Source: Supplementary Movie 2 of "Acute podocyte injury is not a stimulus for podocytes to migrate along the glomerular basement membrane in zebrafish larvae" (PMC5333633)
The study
The authors injure podocytes, the epithelial cells covering the capillaries of the kidney filter (glomerulus), in living zebrafish larvae and follow them by two-photon microscopy. The bacterial enzyme nitroreductase, fused to or expressed with mCherry under the podocyte promoter nphs2, converts the prodrug metronidazole (MTZ) into a cell toxin.

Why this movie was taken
It is the long-term recording of a whole glomerulus under MTZ. The larva is of the transparent Chet strain (nphs2:nitroreductase-mCherry; wt1a:eGFP), 4 days old at the start, embedded dorsal side up in agarose in medium with 5 mM MTZ. Only eGFP was recorded over time, shown here in grey; it marks podocytes and parietal epithelial cells (those of Bowman's capsule). Single panel: each frame is a 3D reconstruction of a z-stack (79 µm deep, 1 µm steps), drift-corrected. The movie covers 24 h in 24 frames; the exact frame interval is not stated. No clock or scale bar is visible in the frames seen.

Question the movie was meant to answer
What happens to the glomerulus and its eGFP-labelled cells during 24 h of MTZ, in brightness, shape and position?

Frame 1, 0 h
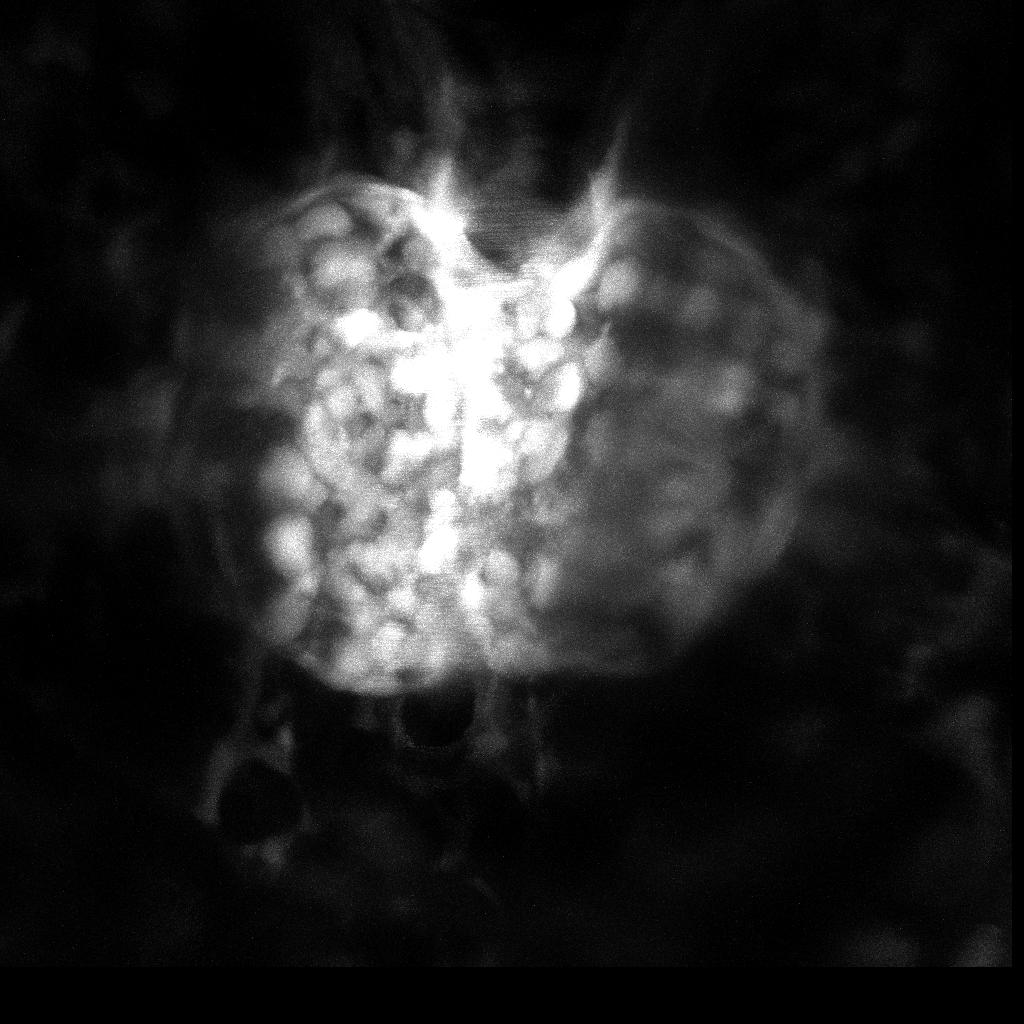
This is the larval pronephric glomerulus, the single midline filter formed when the two kidney primordia fuse beneath the aorta. Blood pressure drives plasma through fenestrated endothelium, basement membrane and the slits between interlocking podocyte foot processes; the filtrate enters Bowman's space, enclosed by parietal epithelial cells, and drains into the paired tubules. wt1a:eGFP marks both epithelia, but only podocytes, through nphs2, make nitroreductase. MTZ should therefore poison podocytes directly and spare the parietal cells, which tests how the filter copes when its outer cell layer is injured. Podocytes are postmitotic in other work, so losses are not readily replaced by division.

At the start the tuft looks largely intact. Rounded eGFP-positive cell bodies, most of them presumably podocytes, lie tightly packed, and the small dark gaps among them are probably capillary lumens or narrow spaces between cells. Packing is loosest at one end of the brighter lobe, which I take as anterior because the midline tissue forks there; here a few larger, dimmer, rounded cells are already set apart by dark spaces. A thin outer contour, probably parietal epithelium, stands clear of this lobe, so Bowman's space is already open there, whereas the dimmer lobe fills its capsule. I see no obvious detachment or fragmentation, although foot processes are too fine to resolve here. The dimmer half may simply lie deeper, and the midline is saturated, so neither brightness difference can be read as injury.

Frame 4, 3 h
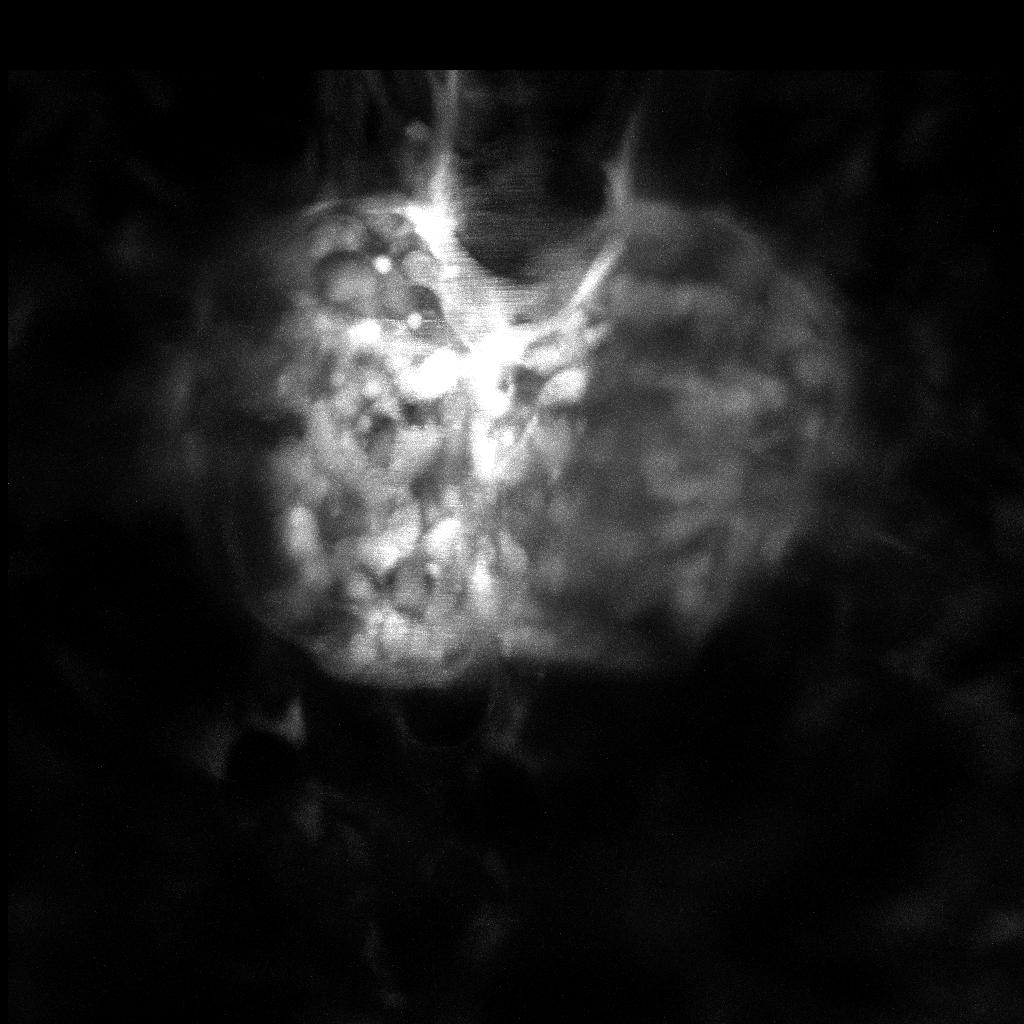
The podocytes appear to be entering the first visible phase of injury, after a lag in which nitroreductase would be converting MTZ into its toxic product. For the first two hours the tuft largely keeps its packing, with a few gaps opening. The anterior cells of the brighter lobe were rounded and set apart from the start, so their spacing alone is no sign of injury. What is new by 3 h is that the outermost of these cells dims and hollows, the dark space around its neighbour deepens, and two small, intense round bodies, absent at 2 h, have appeared among them. The bodies could be shed blebs or apoptotic fragments, but eGFP alone cannot prove death. MTZ products stay largely within the cell that makes them in other zebrafish tissues, where the death is usually apoptotic (PMC13241088), which fits isolated cells being hit first.

Labelled cells near the midline and in the brighter lobe also dim, perhaps through eGFP loss, although bleaching could contribute. Both lobes keep their overall outline, so there is no collapse or mass detachment yet, and Bowman's space has not widened.

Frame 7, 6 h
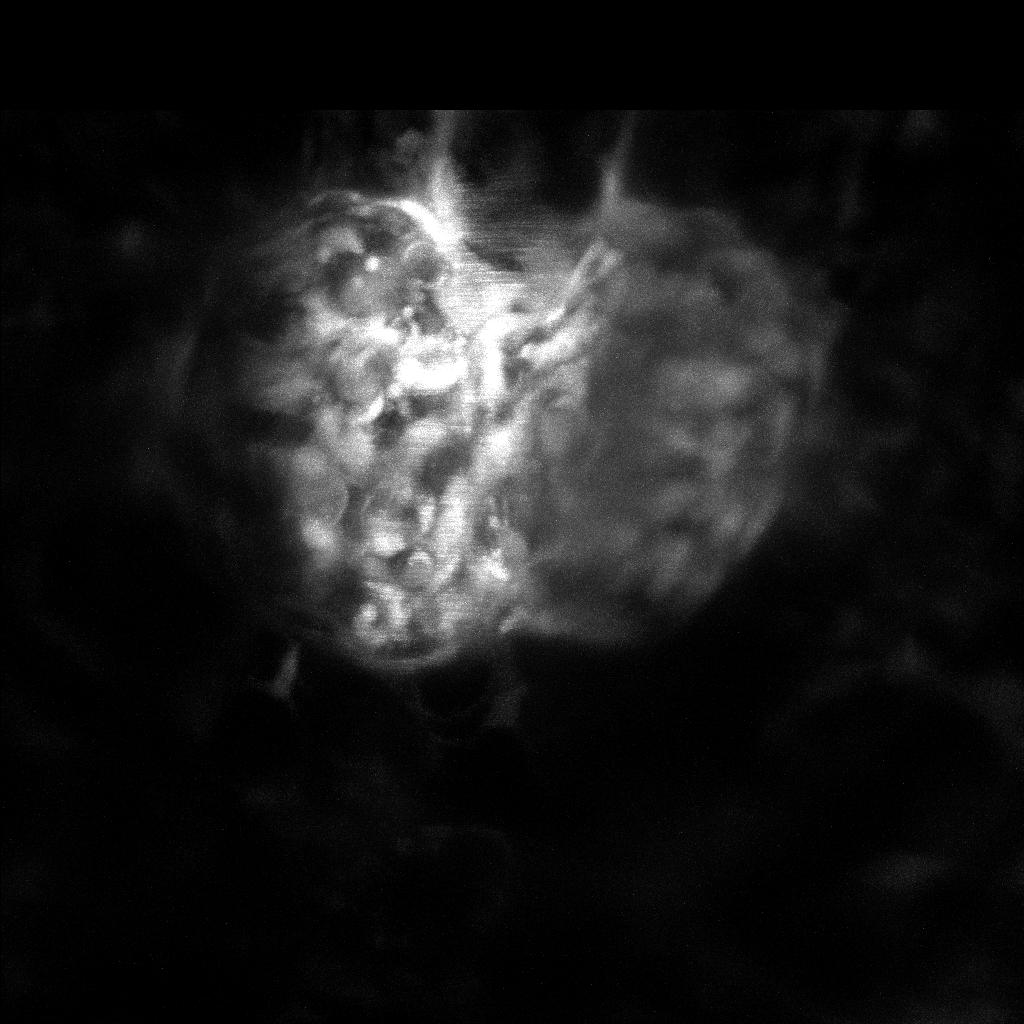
Podocyte injury is now visible through much of the brighter lobe, beyond the anterior cluster. Smooth, rounded profiles appear in its middle and posterior parts, some with bright rims or crescents around dim centres, and dark gaps separate groups of cells that were packed at 3 h. The change builds gradually from 4 to 6 h. The hollow profiles are probably pseudocysts: filtrate trapped under a podocyte expands the space beneath the cell body and stretches its cytoplasm into a thin shell. In injured rat glomeruli, spaces long read as podocyte vacuoles proved mostly to be such extracellular pockets (PMC4264519). Swelling or true vacuoles remain possible, because only cytoplasmic eGFP is shown.

One intense body persists anteriorly, while small grains lie where the second was, so this debris is probably being cleared slowly. The tuft now seems slightly withdrawn from a thin curved rim posteriorly, presumably parietal epithelium, whose smooth contour contrasts with the disrupted podocytes. Laterally the capsule has not moved outward.

The saturated midline resolves into cords as it dims. Most cells remain within the tuft; I see no clear directed migration or wholesale detachment.

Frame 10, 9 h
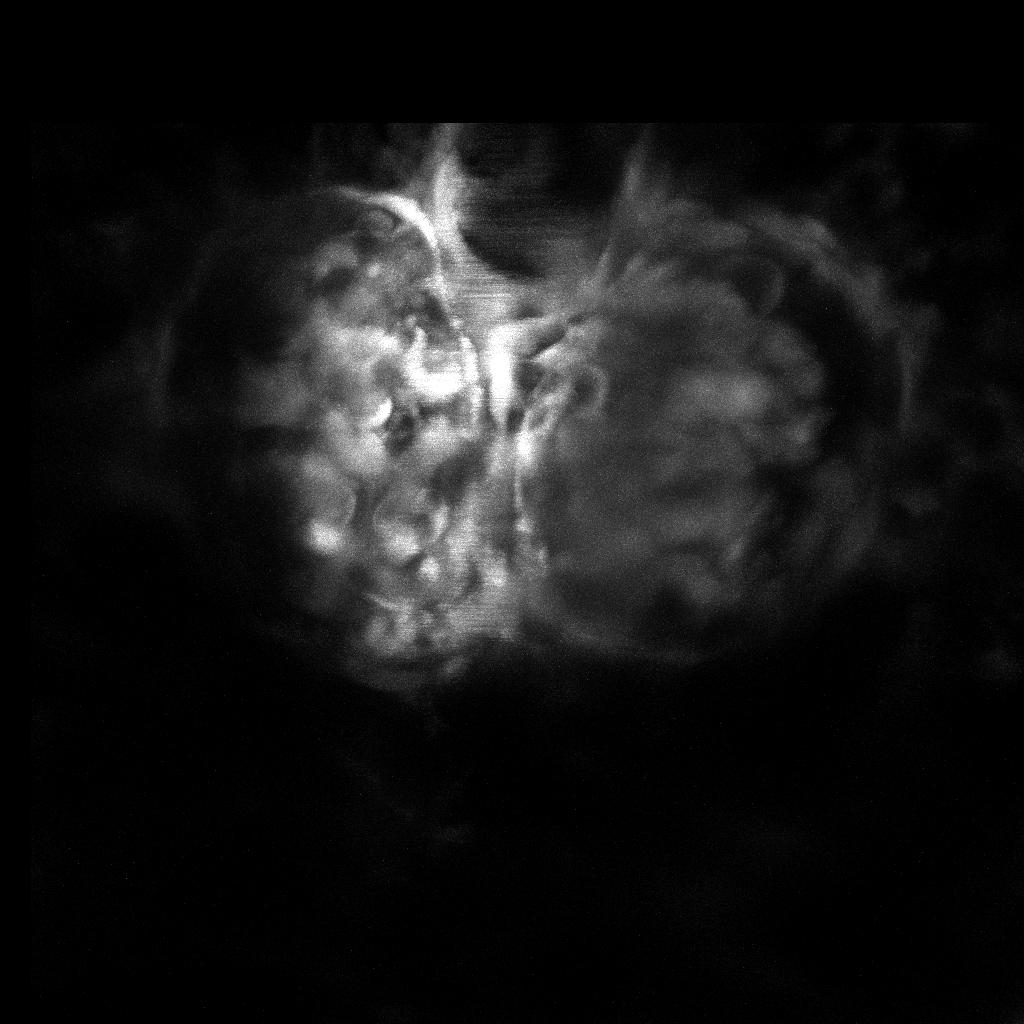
Bowman's space is opening around both lobes. The capsule beside the brighter lobe moves outward first, in one step by 7 h; the dimmer lobe still fills its outline then, but by 8 h a dark crescent separates its cell mass from a thin outer contour laterally and anteriorly. From 6 to 9 h the capsule becomes about 15% wider while the edges of the tuft hardly retreat, so fluid is distending the capsule rather than the tuft shrinking. A glomerulus without nitroreductase also broadens under MTZ, but slowly and with the tuft still filling it, so this fast opening probably follows podocyte injury. Filtrate may be entering through a damaged barrier faster than it drains, perhaps because debris or protein impedes the tubule, though flow and leakage are not measured. The parietal layer stays thin and continuous where visible.

Podocyte disruption persists in the brighter lobe, with hollow profiles, bright crescents and further anterior dimming. The remaining intense body fades by 9 h, consistent with slow clearance. A ring-like profile beside the midline, clear from 7 h, may be a swollen cell or a capillary loop in section.

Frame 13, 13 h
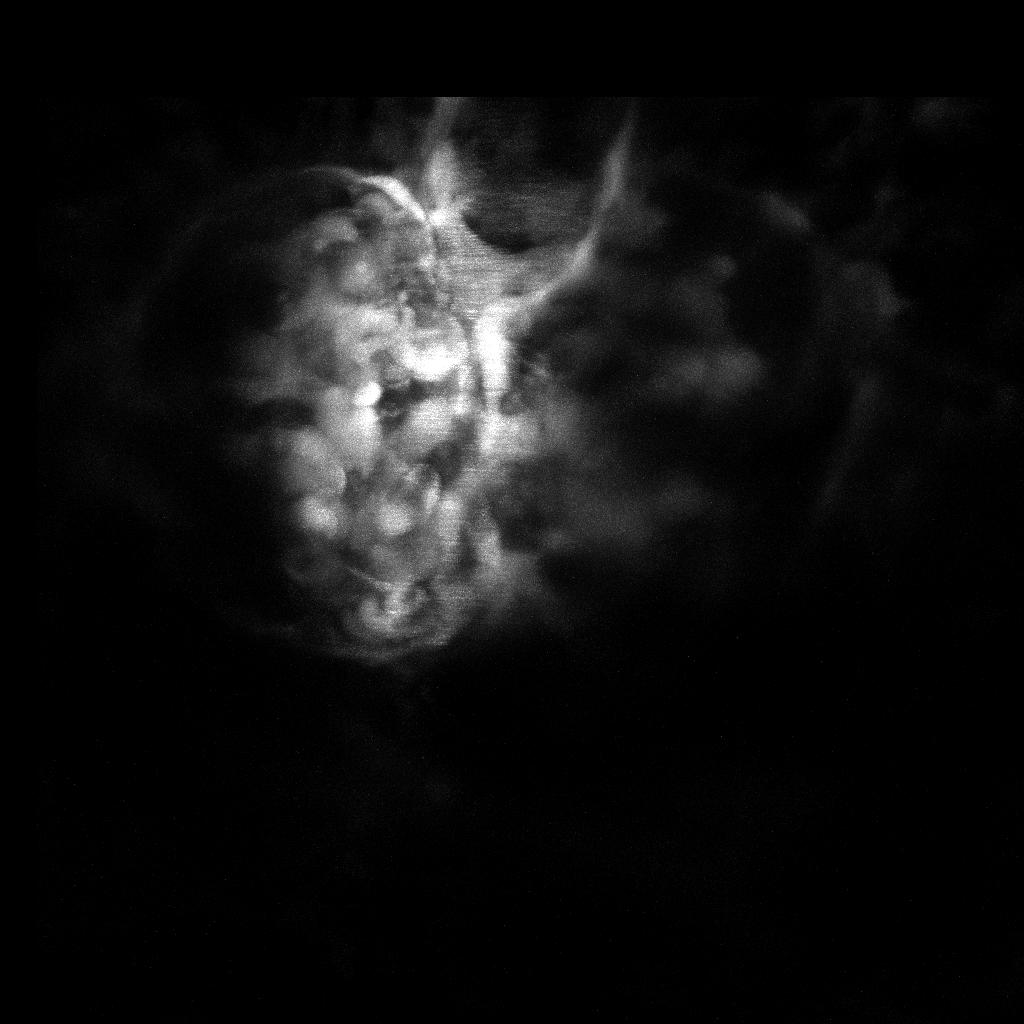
The dimmer lobe loses most of its labelled podocyte mass, and abruptly. Through 11 h it remains a coherent dome inside the widened Bowman's space; one frame later, about an hour on and labelled 13 h, its eGFP has fallen by nearly two thirds, only hazy patches remain where its brightest parts were, and the ring-like profile beside the midline has gone. The brighter lobe and midline keep their brightness and pattern through the same step, which rules out bleaching or a general depth shift as the main cause; a local tilt is less likely but not excluded. The podocytes have therefore probably detached as a sheet or cluster, as junction-linked podocytes do in injured rat glomeruli (PMC4264519), or ruptured and lost cytosolic eGFP. No detached mass is seen in Bowman's space, so where the cells went, and whether they died, is not shown.

The capsule beside this lobe was still moving outward up to 11 h, but has started back inward by 13 h, perhaps because pressure in Bowman's space fell there. Beside the brighter lobe it reaches its widest position.

The brighter lobe's rounded cells stay clustered on the tuft, and one bright crescent becomes a compact, intense body, perhaps a condensing cell or bleb. No parietal cells visibly move onto the tuft.

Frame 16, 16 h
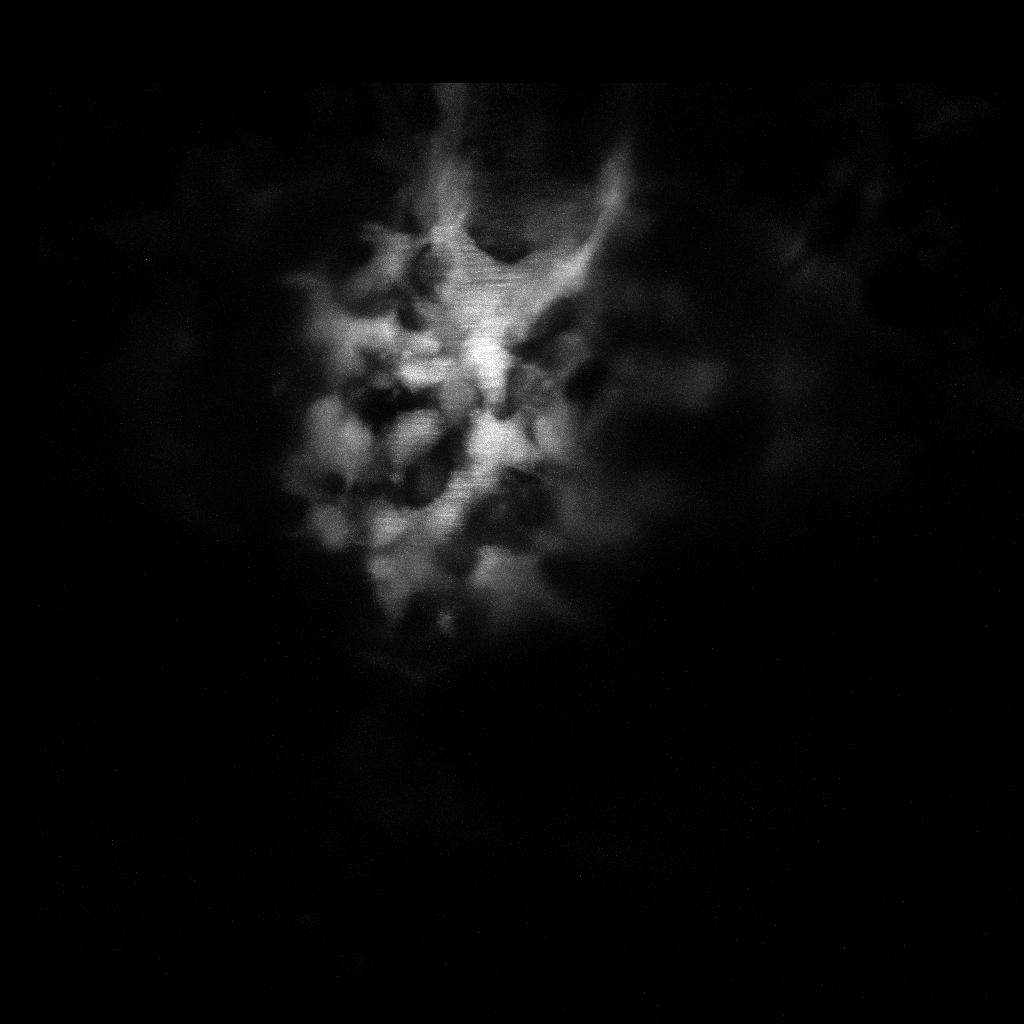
The brighter lobe now loses labelled podocytes in one step, as the other did: at 14 h it is still a packed mass, but by 15 h its eGFP has halved and many rounded profiles, the intense body and the anterior and posterior edges of the tuft are gone. The midline and the remnants of the dimmer lobe change little in that step, so this is again a local loss, probably detachment or rupture of the outer podocytes after their long hollow, pseudocyst-like stage. Several cell bodies near the lobe's centre stay in place, now more angular and separated by dark spaces that could be capillary lumens or fluid.

Bowman's capsule is meanwhile shrinking back. Its contour moves inward on both sides from 13 to 16 h, and by 16 h it is about as wide as before it swelled. Filtration may have failed as the podocytes came away, or the trapped fluid may have escaped down the tubule or through a tear; none of these is shown. The anterior parietal rim vanishes in the same hour as the podocytes, although these cells lack nitroreductase, which fits a slackening, folding or torn capsule, while a faint posterior rim persists.

From 15 to 16 h the tuft pattern barely changes beyond slight dimming, and no parietal cells visibly move onto it.

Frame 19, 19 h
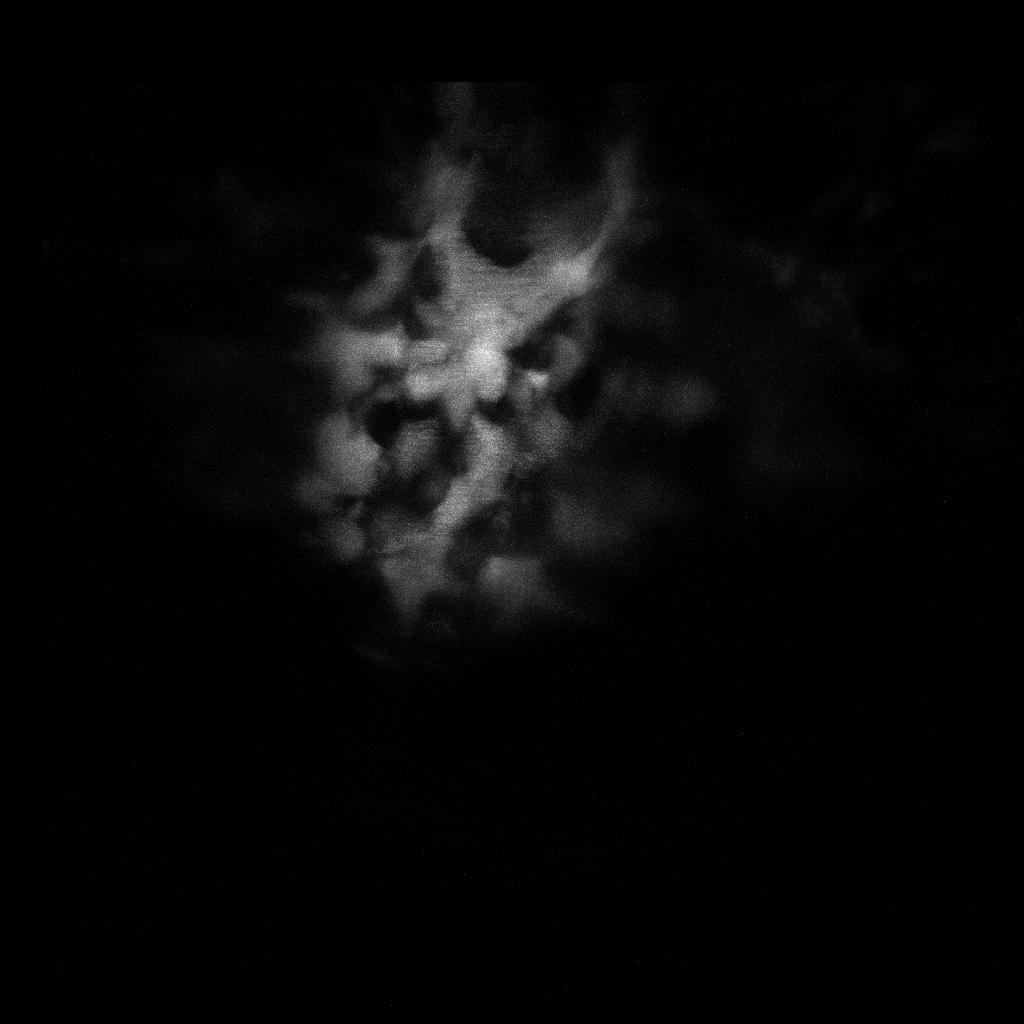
The injured tuft has entered a slow phase: the remaining cells largely hold their positions, with no further abrupt loss. Podocytes are probably still deteriorating locally. A rounded cell body near the centre of the brighter lobe fades by 19 h, while the space beside it becomes larger and darker. Across the midline, another cell body dims and turns grainy as a small intense body appears next to it from 18 h. That sequence fits cytoplasm leaking out or fragmenting, with a condensed remnant or bleb, but it does not prove death.

Bowman's capsule continues to draw in until about 18 h, narrower than before it swelled, and its contour becomes hazy. It is probably slack, with little filtrate left to hold it open, though flow is not measured.

The midline tissue also separates: its broad junction with the posterior cord narrows, leaving a dark gap by 19 h. Retraction, or loss of a bridging cell, could do this.

The general dimming includes the anterior midline arms and tissue outside the glomerulus, which should make no nitroreductase, so an optical change or bleaching contributes and eGFP brightness cannot serve as a podocyte count. The surviving cells do not visibly spread into the gaps, and no parietal cells clearly move in to cover them.

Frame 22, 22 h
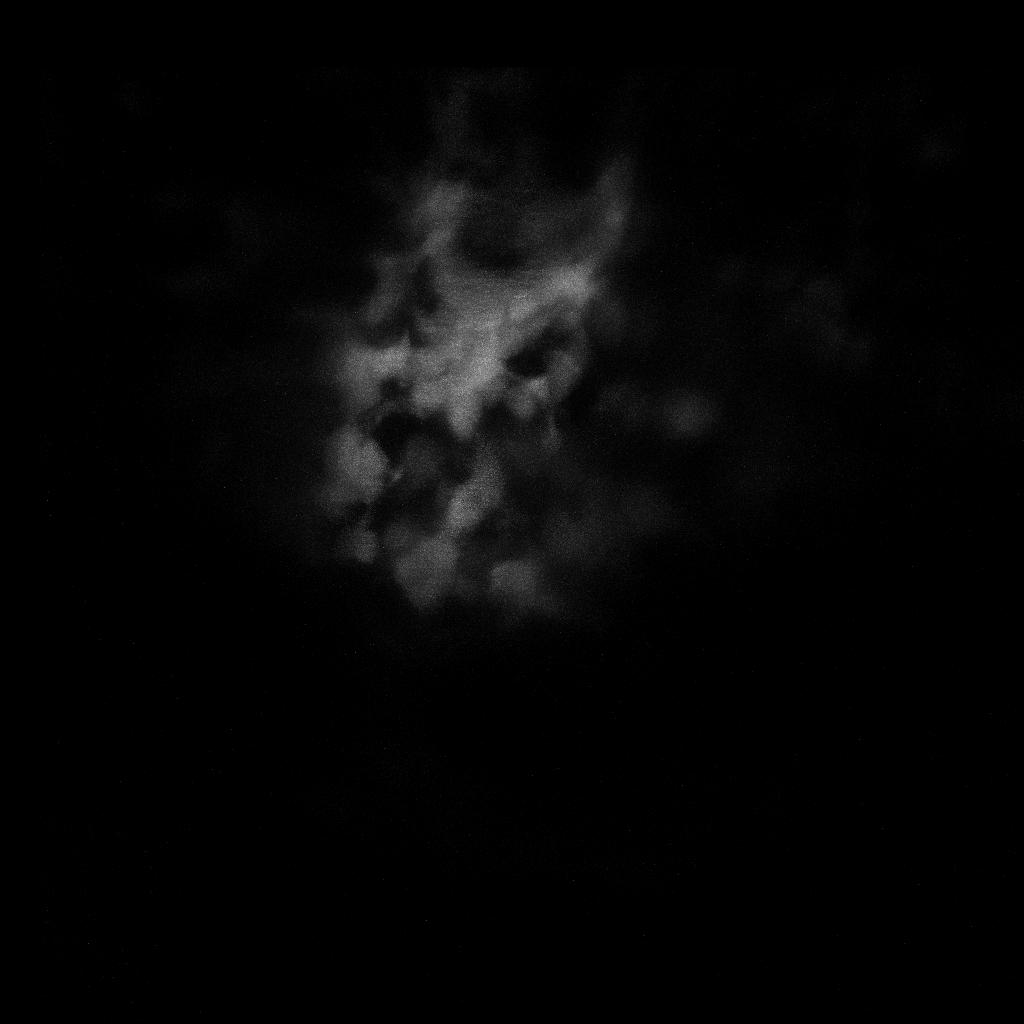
The tuft continues to wear away slowly, with little change until 21 h and then a clearer step by 22 h. The labelled cord running posteriorly from the midline loses its anterior end, leaving a shorter, spindle-shaped piece separated by a wider gap. The grainy cell body across the midline fades almost completely, and a thin labelled strand is left near its former place, beside the small intense body, which also dims. Together these fit poisoned podocytes losing cytoplasm or pulling away, with the strand perhaps a stretched process or remnant.

The midline tissue also changes shape in the same step: its separate posterior knobs merge into one blunt tip, and haze fills the notch between its anterior arms. A tilt or depth shift therefore probably contributes, and the overall dimming still cannot be read as cell loss.

Several lateral and posterior cell bodies hold their positions without spreading over the gaps, so I see no sign of repair. The parietal layer is now too faint to assess.

